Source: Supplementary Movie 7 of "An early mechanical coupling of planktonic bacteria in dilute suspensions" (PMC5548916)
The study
The authors use optical tweezers (a focused infrared laser that holds and moves a single cell) to test whether bacteria in dilute liquid cultures move independently of one another. Several species are filmed.

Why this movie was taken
It is one of a series in which one bacterium is trapped and moved among its neighbours. Here the species is Pseudomonas aeruginosa, grown in nutrient broth at 28 °C to OD650 0.2, a lower density than the other cultures, chosen because no visible aggregates had formed. The methods say that sodium azide was added to stop the cells swimming, samples were kept at 4 °C before filming at room temperature, and the trapped cell was moved by hand at different speeds and in different directions. Single panel, transmitted light, no fluorescent marker. The white circle marks the initial position of the trap. The large dark blurred spot is not identified by the paper. Scale bar 15 µm. Recorded at about 50 frames per second; no clock is printed and the playback speed of this file is not stated. Species identified from caption and file order.

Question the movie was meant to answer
When one trapped bacterium is moved, do other bacteria in the field respond or not, and if so, over what distance?

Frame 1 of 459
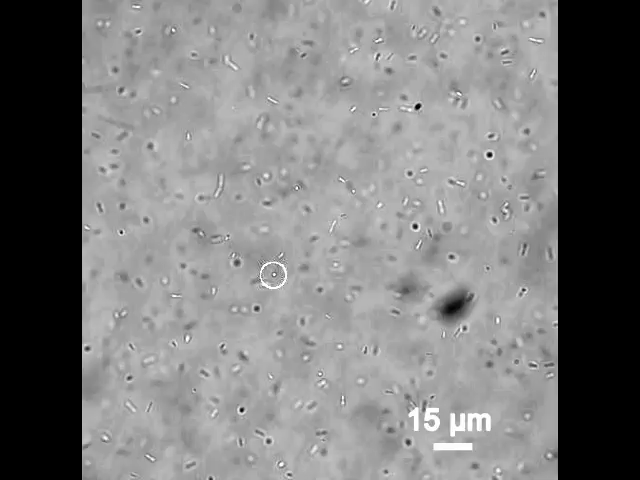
Pseudomonas aeruginosa cells hang in broth as separate rods, each a few micrometres long, and with no label they are visible only because they refract light differently from the medium. Normally each cell swims with a rotary motor turning a polar flagellum, powered by the proton gradient that respiration maintains. Azide blocks respiration, so the remaining motion should be Brownian, drift or externally imposed. The species can also secrete polysaccharides and release DNA, and it carries pili; such material could join cells while staying invisible in transmitted light.

The experiment pulls on one cell to probe for such links. In free liquid, a dragged cell moves its neighbours only through flow that weakens with distance and acts while it moves. A tether or soft matrix could instead make selected, distant cells follow, perhaps with delay or recoil.

At the start, the cells look dispersed, mostly micrometres apart and pointing in many directions. Sharp rods and blurred spots show that they occupy several depths. A few end-to-end pairs are probably dividing. The compact dot inside the circle is probably the trapped cell, held upright along the beam. There is no obvious clump around it, but a still image cannot exclude unseen connections.

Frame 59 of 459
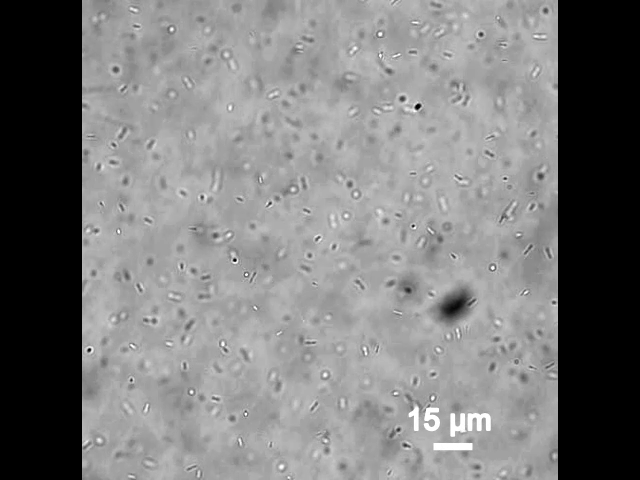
The trapped cell is swept back and forth along one line, and its neighbours go with it. The opening frames repeat one still image, so stillness there says nothing about motion. Once the recording runs, the compact round cell goes about 19 µm left of its starting point, about 47 µm right, then some 39 µm back left, so it ends only 11 µm from where it began.

During the rightward sweep, cells within about 15 µm of the path typically move 2.5 µm the same way, and those 25–50 µm away about 1 µm. In the leftward run, still unfinished, the close cells have come back by about 1.5 µm. Flow around the moving cell would fade with distance and reverse like this; a soft link could do so too.

On top of this shared motion, rods rotate and jitter in differing directions. Thermal agitation would produce that, and no cell makes a straight run, so azide has probably silenced the flagella. Many cells blur while others sharpen, but the trapped cell stays sharp, because the trap travels with the focal plane.

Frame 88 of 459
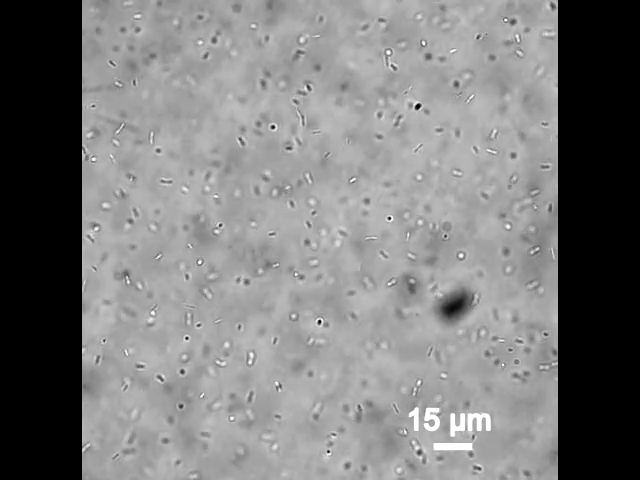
The trapped cell keeps a regular beat along its line, and nearby *Pseudomonas* cells follow each stroke. It reaches the left end of its path, makes four full crossings of about 47 µm, right, left, right and left, six frames each, and is about 28 µm into the next by the end. So constant a stroke and rhythm suggest that the trap is driven by a steady signal rather than steered stroke by stroke.

Cells 6–15 µm from the path typically shift 2–3.5 µm per crossing, those 15–25 µm away 1.5–2.5 µm, and those 25–50 µm away about 1 µm. They reverse when the trap reverses, which one-way drift or chance cannot explain. None makes a swimming run, which fits silenced flagella.

Meanwhile blurred dark cells sharpen and then brighten, and sharp cells fade, in the same order across the field. The trap and its focal plane are therefore probably being carried through the depth of the culture. A loose string of rods comes into view above the middle of the field; secreted material could join them, or they may simply overlap in depth.

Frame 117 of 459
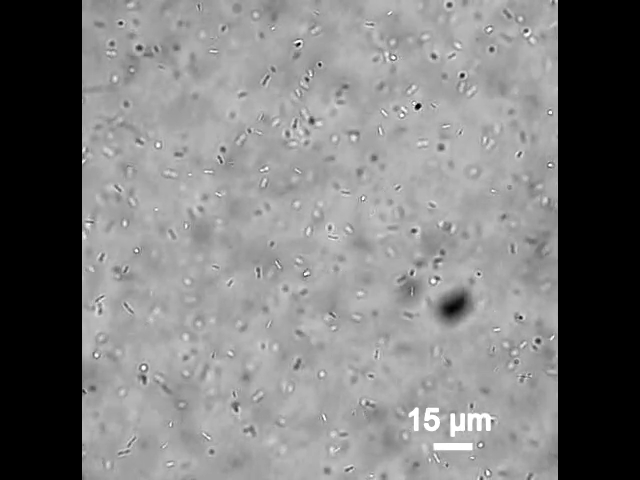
The trapped cell continues its fast beat, probably picks up a second cell, and nearby cells follow every reversal. It finishes a rightward run by about 20 µm, makes four full 47 µm crossings, then heads left again by some 16 µm. At the left end, about frame 97, it meets a dark round cell lying on the path; afterwards the moving body usually looks two-part, so the laser or direct contact has probably joined them.

Untrapped cells 15–25 µm from the path move about 1.3 µm with the crossing before this meeting and about 2.5 µm with each one after it. Those 35–50 µm away go from 0.7 to about 1.5 µm. A larger body pushes more liquid, so a rise is what viscous flow would produce, though stroke-to-stroke scatter adds to it.

For one upright rod I estimate flow of 2–3 µm at 10 µm and about 1 µm at 30 µm. Flow is therefore close to sufficient, while soft secreted links remain possible but invisible. The string of rods above the middle now looks like a loose group, perhaps connected or merely overlapping in depth.

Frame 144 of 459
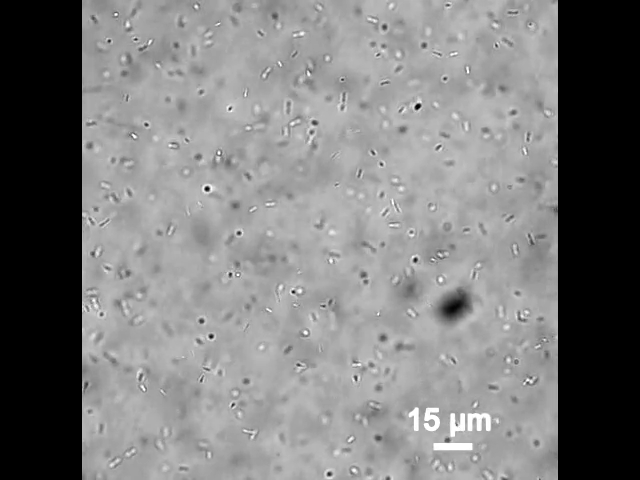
The trap drops its load, the neighbours fall still, and a slower stroke then begins with what is probably another cell. The two-part body goes about 15 µm farther left and stops by frame 119. Until about frame 127 it stays there and blurs like any free cell. Neighbours close to the path, which had moved about 2 µm in the last frames of the stroke, now shift by only about half a micrometre, mostly a slow creep. A stretched elastic link should pull them back quickly, and no such recoil stands out from the jitter.

Near frame 128 a compact single cell sharpens at the right end of the same line. It is drawn about 45 µm left at a gentler pace, turns, and starts back by 5 µm. Cells within 15 µm lean about 1 µm with it and farther ones barely move; the slow creep seen in the pause, in the opposite direction, probably hides part of the response.

Most rods sharpen, brighten and fade in turn, so the focal plane still moves through the culture. The large dark spot never changes focus, suggesting dirt in the optics rather than a bacterial aggregate.

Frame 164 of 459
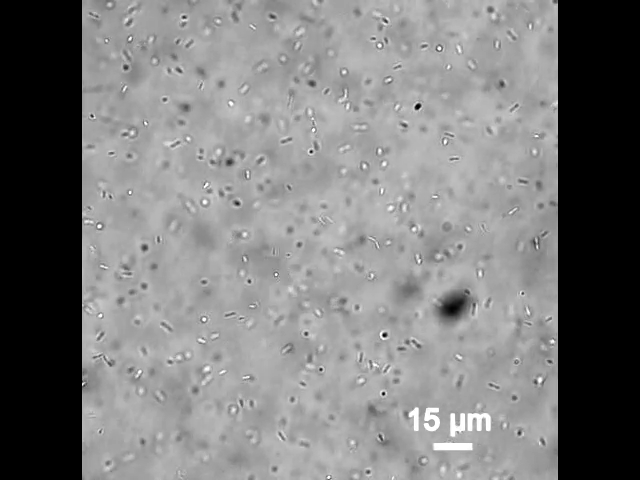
The trapped cell again drags its neighbourhood along, now at the slower rhythm: it sweeps about 42 µm right, slows to a turn, then returns about 27 µm left along the same line. Cells within 15 µm of the path typically move 2–2.5 µm right during the outward sweep, a few of them nearly 4 µm. Those 25–35 µm away move almost 2 µm, those at 35–50 µm about 1 µm, and more distant cells about half a micrometre. On the unfinished return, the closest cells come back about 1 µm and most others less.

This gradual decline, with neighbours on both sides following, fits flow driven by the moving cell. Dragging one rod over 40 µm of free liquid should carry cells 10 µm away by 2–3 µm, as here. Soft secreted links could add to this. Incomplete return might reflect links that slip, but the unfinished stroke, a slow creep of the sample, Brownian motion or the continuing focus change could also explain it. No cell is visibly towed, so a tether remains unproven.

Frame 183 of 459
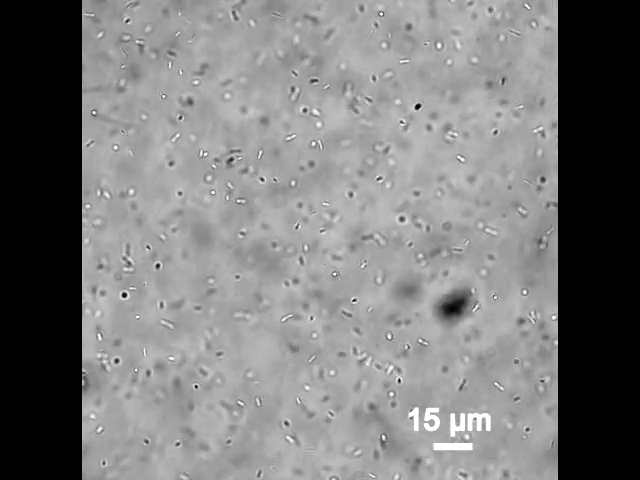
The trapped cell reverses its stroke, and its neighbours move with the new run. It finishes its leftward run by about 20 µm, slows and turns, then sweeps about 44 µm right along the same line. The cells around it hardly shift during the end of the leftward run. During the rightward sweep, those within 15 µm of the path typically move 2.3 µm right, a few nearly 4 µm; those 15–25 µm away 2 µm; and those 25–50 µm away about 1.3 µm. Even cells beyond 50 µm drift nearly 1 µm the same way, although a slow creep of the sample probably contributes there.

The neighbours move smoothly while the trap moves, with no tug or recoil, so shared viscous flow is sufficient in form. It also nearly suffices in amount close to the path, where I estimate 2–3 µm for one upright rod at 10 µm. At 30 µm I would expect about 1 µm, slightly less than the cells show. A soft, invisible secreted matrix could supply the difference, but so could a larger drag on the trapped cell than I assume.

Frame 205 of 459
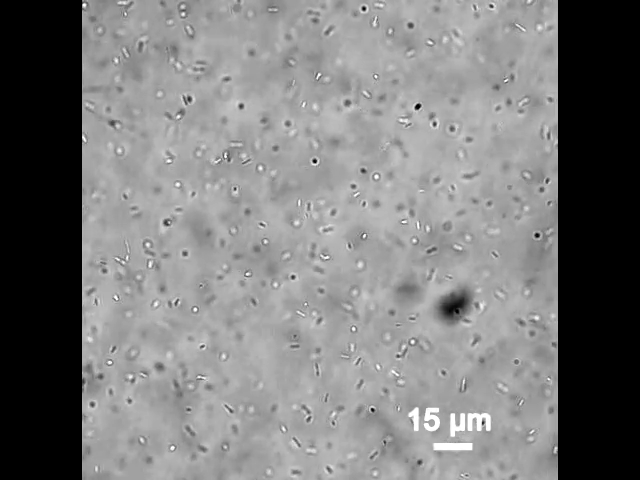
The trapped cell reverses again, and the culture's response fades with distance. After edging about 4 µm farther right and turning, the cell runs about 48 µm left on the same line, fastest near the middle of the path, then turns and starts right by about 9 µm. Cells almost on the path typically shift 2–3 µm left, one or two about 5 µm, mostly as the trap nears them. Cells 6–25 µm off move about 1.5 µm, those 25–50 µm off 0.6–0.8 µm, and the nearest begin to edge back right as the trap turns.

Shared flow predicts this decline and prompt reversal. The shifts are smaller than in the preceding rightward sweep, probably because the slow rightward creep of the sample now opposes the drag. Nothing here exceeds the 2–3 µm that I expect flow from one rod to cause at 10 µm, so this stroke gives no support for a soft matrix, though it cannot exclude one. The loose group of rods about 45 µm away gives no sign of being pulled as a unit. Continued refocusing limits how many cells can be followed.

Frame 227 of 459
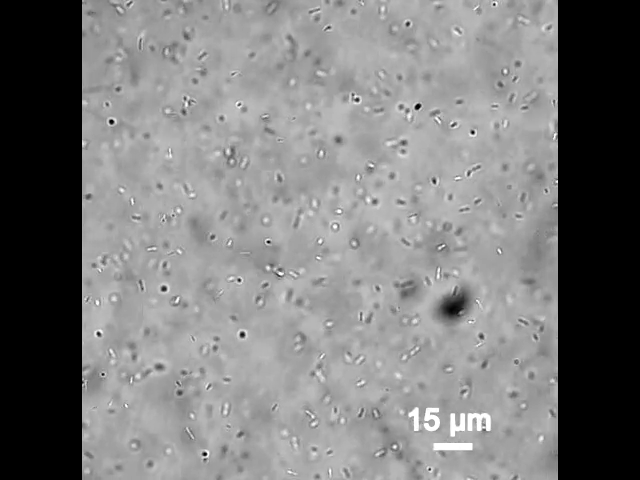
The trapped cell switches from slow to fast strokes, and its neighbours reverse with it at either pace. It runs about 39 µm right at the slow rhythm and turns. From about frame 219 it speeds up, going back 48 µm left in one rapid burst and then right again by about 21 µm. Near the right turn it seems to gather a rod beside it, so the moving body looks compound for a while.

Cells 6–15 µm from the path move about 4 µm with the slow rightward run, 2.6 µm with the fast return and nearly 2 µm with the new start. Those 25–35 µm away follow by 1.5, 2 and 1.3 µm. Cells 35–50 µm away still follow each reversal by about 1 µm, and those at 50–70 µm by half a micrometre or more.

The fast return moves neighbours no farther than the slow outward stroke. Viscous flow predicts this, because displacement depends on the path dragged rather than its speed; an elastic matrix could look similar. The larger shift on the rightward run probably includes slow creep of the sample and the drag of the added rod.

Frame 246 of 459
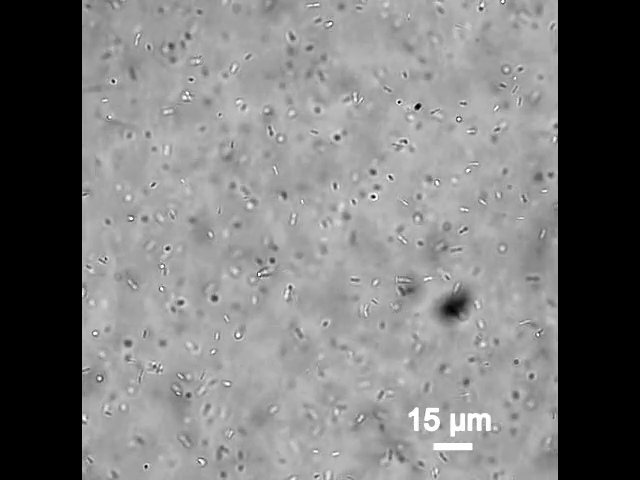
The trapped cell is driven back and forth in fast strokes, and nearby cells reverse with every one. Along the same line it runs about 26 µm right, 48 µm left, 48 µm right and then 34 µm left. At first the moving body is compound; around frame 236 an elongated companion is left behind near the left end, and a compact cell goes on alone.

Cells 6–15 µm from the path follow by about 2 µm right, 2.4 left, 2.4 right and 1.4 left, some of them by 3–4 µm. Those 25–35 µm away follow by a little over 1 µm. Cells around the loose group, roughly 50 µm away, sway only about 0.7 µm in step, no more than cells equally far off on the other side, so the group is not being pulled as a unit.

Repeated matching reversals make chance Brownian motion a poor explanation. The prompt, fading response is what flow from one small cell would give, and its size near the path is within my estimate of 2–3 µm at 10 µm. A soft secreted matrix could still contribute, but no recoil or selective towing points to it.

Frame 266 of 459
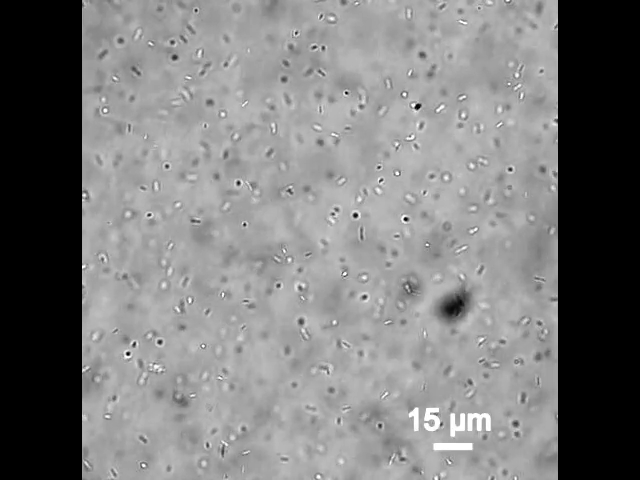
The trapped cell keeps sweeping along one line, and its neighbours reverse with each stroke far into the culture. It finishes a leftward run by about 13 µm, then makes three full crossings of about 47 µm, right, left and right. Cells 6–15 µm from the path typically shift 2.9, 2.2 and 2.9 µm with these, a few nearly 5 µm. Cells 15–25 µm away follow by 1.6–2.9 µm, those 25–35 µm away by 1–2 µm and those 35–50 µm away by about 1 µm. Beyond 50 µm the shift is under 1 µm and cannot be trusted for a single cell, yet the average over many cells still changes direction with the trap.

No edge to the response appears: it simply weakens with distance, as flow does. I estimate 2–3 µm beside the path and about 1 µm at 30 µm for one upright rod, so the measured shifts are equal to flow or somewhat above it. Soft secreted material could supply the excess. So could a second cell lying under the first along the beam, because the trapped body looks compact at some moments and slightly two-lobed at others.

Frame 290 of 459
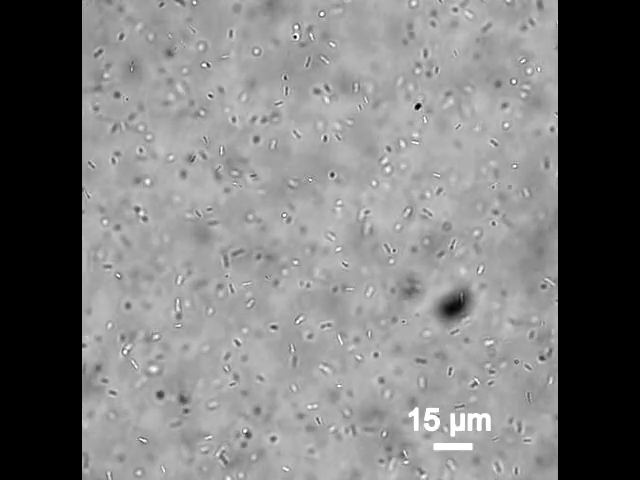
The trap drops its cell and starts again at right angles with another, and the neighbours turn their response to match. After edging about 10 µm back from its right turn, the trapped cell is let go near frame 268 and stays there as a free cell, moving only with its surroundings. In the next frame a small rod close to the middle of the old line has been pulled about 8 µm onto a perpendicular line, so the trap has probably caught a fresh cell. That cell runs about 26 µm toward the lower part of the field, then makes three fast crossings of 47 µm, up, down and up.

Cells 6–15 µm from the new path follow by about 2.6, 1.6 and 1.9 µm along the new axis, and those 25–50 µm away by 0.5–1.3 µm. Across that axis, their shared shift is generally no more than about half a micrometre and shows no matching rhythm.

The response therefore follows the direction of the drag, which fixed-direction drift cannot explain. Its size is about what flow from one rod should give, so a soft secreted matrix is not needed here. Continued refocusing carries the scene to deeper or shallower cells.

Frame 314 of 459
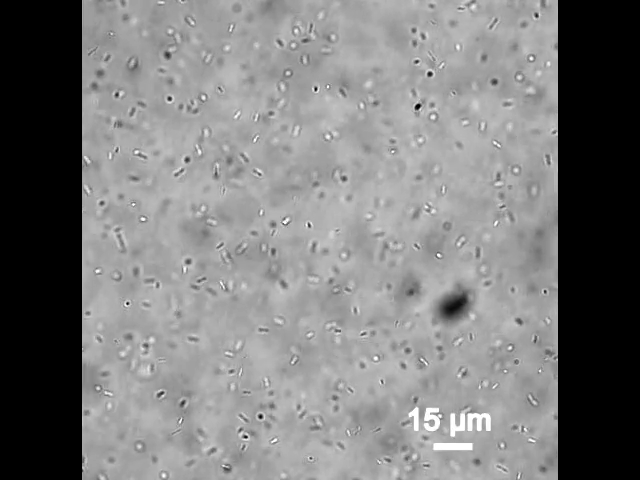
The trapped cell makes one more fast pair of strokes at right angles to its earlier line, and then the trap exchanges or doubles its load. The cell runs 47 µm out, 47 µm back and about 10 µm out again, where it is let go near frame 304. There it stays within about 1 µm, without springing back. One frame later a second compact cell is held some 9 µm farther out on the same line. It is drawn slowly inward by about 19 µm, reaches the released body, and from about frame 308 the two move together as a two-part body that slows into a turn.

Cells 6–15 µm to the sides move about 3 µm with each fast stroke, those 15–25 µm away 2–2.5 µm, those 35–50 µm away about 1 µm, and all reverse with it. The shorter, slower pull moves close cells by about 1 µm.

The neighbours need no contact with the trapped cell to follow it, and flow and a soft secreted matrix would both do this. The joining shows how the laser can gather cells, so a compound body here need not mean that the bacteria were already linked. A larger body would also strengthen the flow.

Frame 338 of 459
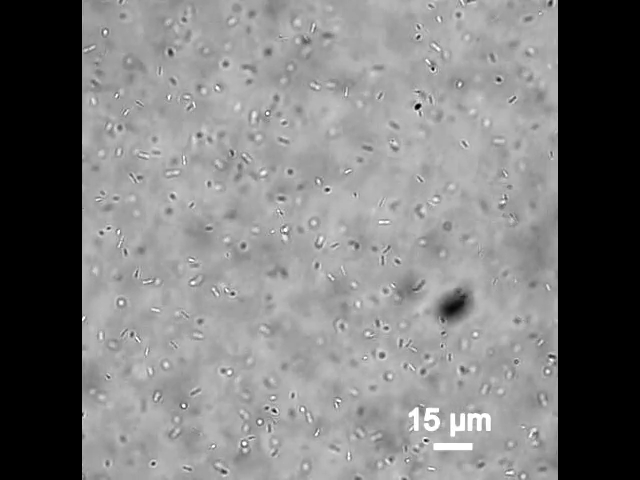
The trapped two-part body makes a full, slow stroke along its newer, perpendicular line, and the surrounding cells go out and back with it. It runs about 44 µm toward the lower part of the field, turns, then returns about 41 µm. Cells 6–15 µm from the path typically move 2.3 µm with the outward run and nearly 4 µm with the return, some of them about 5 µm. A cell nearly on the path shifts a few micrometres as the trap passes, but is not carried along.

The response reaches well beyond these neighbours. Cells 25–35 µm away move about 1 µm out and 2.3 µm back, those 35–50 µm away 1.1 and 1.4 µm, and those 50–70 µm away 0.5 and 1 µm. The return is larger at every distance, so slow upward creep of the sample probably adds to it.

Because the trapped body now contains two cells, it should push more liquid: I estimate 3–4 µm at 10 µm and about 1.5 µm at 35 µm. The graded, prompt reversal without selective towing is therefore close to what flow alone would give, and soft secreted material is possible but not required.

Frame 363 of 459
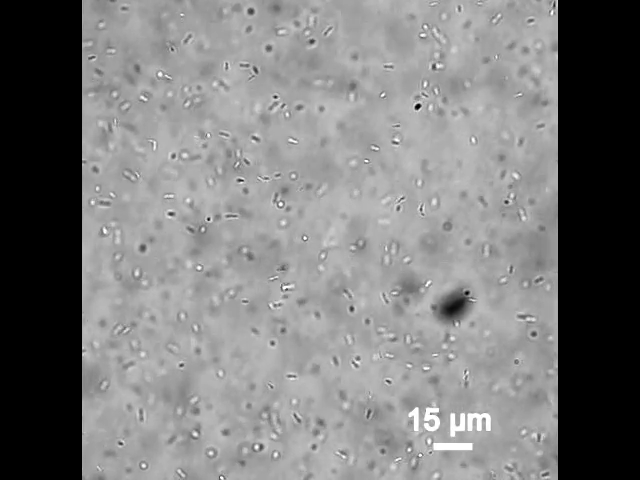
The trapped body makes another stroke along the perpendicular line, still carrying its companion. It slows into a turn near the top of its path, runs about 48 µm toward the lower field, slows and turns, then comes back some 18 µm. Its body keeps an elongated, two-part look through the whole run, as expected for two cells held together by the laser or stuck to each other. That added drag would strengthen the flow.

Cells 6–15 µm from the path move about 3.4 µm with the long run, those 15–25 µm away 2.8 µm, those 25–35 µm away 2.5 µm, and those 35–70 µm away 1.2–1.5 µm. With the start of the return, close cells come back about 2–2.5 µm, a few on the path over 5 µm, and distant ones about 1 µm, far less than the trap itself.

The neighbours thus follow in a graded way without being towed, and even cells 50 µm away are not at rest. With a compound body, flow explains most of this response. The shifts at 25–35 µm still look somewhat large for it, so a soft secreted matrix remains possible, without direct evidence.

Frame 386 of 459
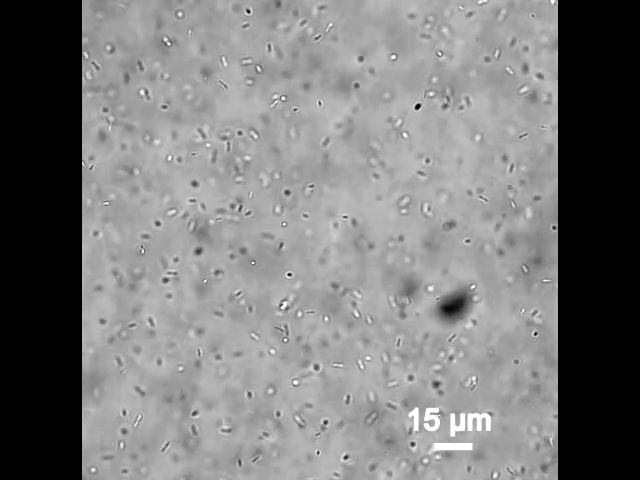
The trapped body, still compound, completes its return by about 29 µm, runs some 37 µm toward the lower field, and is then let go. The culture reverses with it. Cells 6–15 µm from the path move about 3.2 µm back and 3.6 µm forward, those 15–35 µm away 1.4–2.6 µm each way, and those 35–50 µm away 1.2 and then 1.7 µm. Cells at 50–70 µm still shift by 0.7–1.1 µm, so the response fades gradually rather than ending at an edge.

From about frame 382 the body stays where it was dropped, within about 1 µm. Its close neighbours creep back only about 0.3 µm in the next two or three frames, barely above jitter. By frame 385 a different, compact cell is held at the other end of the line and begins to move.

The release is a useful test: if stretched elastic links had been pulling the body or its neighbours, they should have sprung back once the laser let go. No large, fast recoil appears, which favours viscous flow. The pause is short, however, and a weak or slowly relaxing secreted matrix could escape notice.

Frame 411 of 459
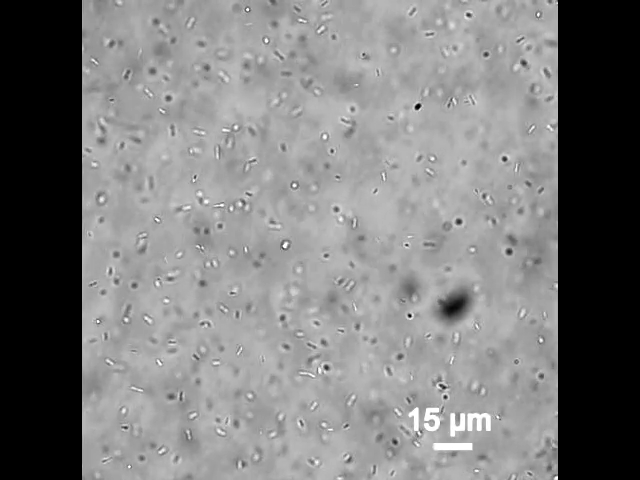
The trap now drives a fresh, compact cell in fast perpendicular strokes, and the surrounding cells reverse with it. The cell runs about 43 µm toward the lower field and overtakes the compound body dropped earlier. The two touch or overlap for a few frames, but the trapped cell pulls away and leaves that body behind to blur. It then crosses about 47 µm up, down and up again before starting down by 13 µm, when the body once more looks two-part.

Cells 6–15 µm from the path move about 1.7 µm with the first run, then 4.1, 2.9 and 3.2 µm with the full crossings. Cells 15–25 µm away follow by 2.3–2.9 µm, those 25–35 µm away by 1.4–2.1 µm, and those 50–70 µm away by about 1 µm.

The dropped body does not stay attached, so whatever held it to the earlier cell does not anchor it to this one. The shifts near 20 µm are about one and a half times my estimate for flow from one rod. A soft secreted matrix could cause that. Further cells stacked along the laser beam, invisible from above, could do so equally well.

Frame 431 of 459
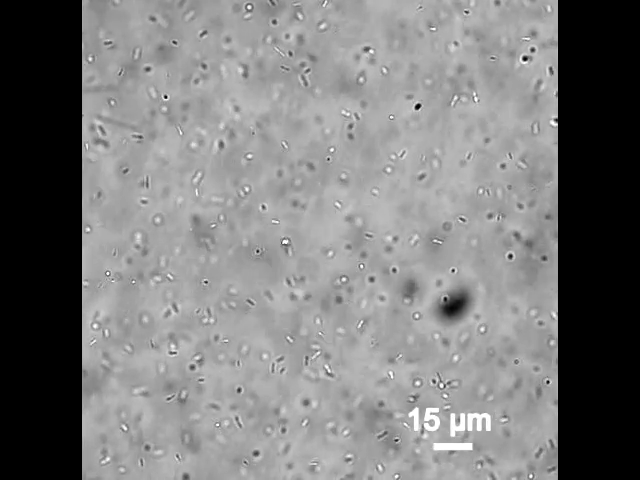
The trapped body is driven through four alternating strokes along its perpendicular line, and neighbours reverse with each one. It runs about 35 µm out, 47 µm back to a point above its start, 47 µm out again and 36 µm back. Cells 6–15 µm to the side typically shift 2 µm with the first stroke and 2.7–3.7 µm with the others, some of them about 5 µm. Cells 15–25 µm away follow by 1.7–2.7 µm, those 25–35 µm away by 1.3–2.1 µm, and those 50–70 µm away by 0.7–1.1 µm.

The body looks two-part for most of this, so it probably holds two cells. For two joined cells, I estimate flow would give 3–4 µm at 10 µm and about 1.5 µm at 30 µm. Flow therefore nearly accounts for this set, and a soft secreted matrix is hardly needed.

A small cell on the path disappears after the trap passes, and the trapped body ends with a blurred tail. It may have picked up that cell, but overlap or refocusing is equally possible.

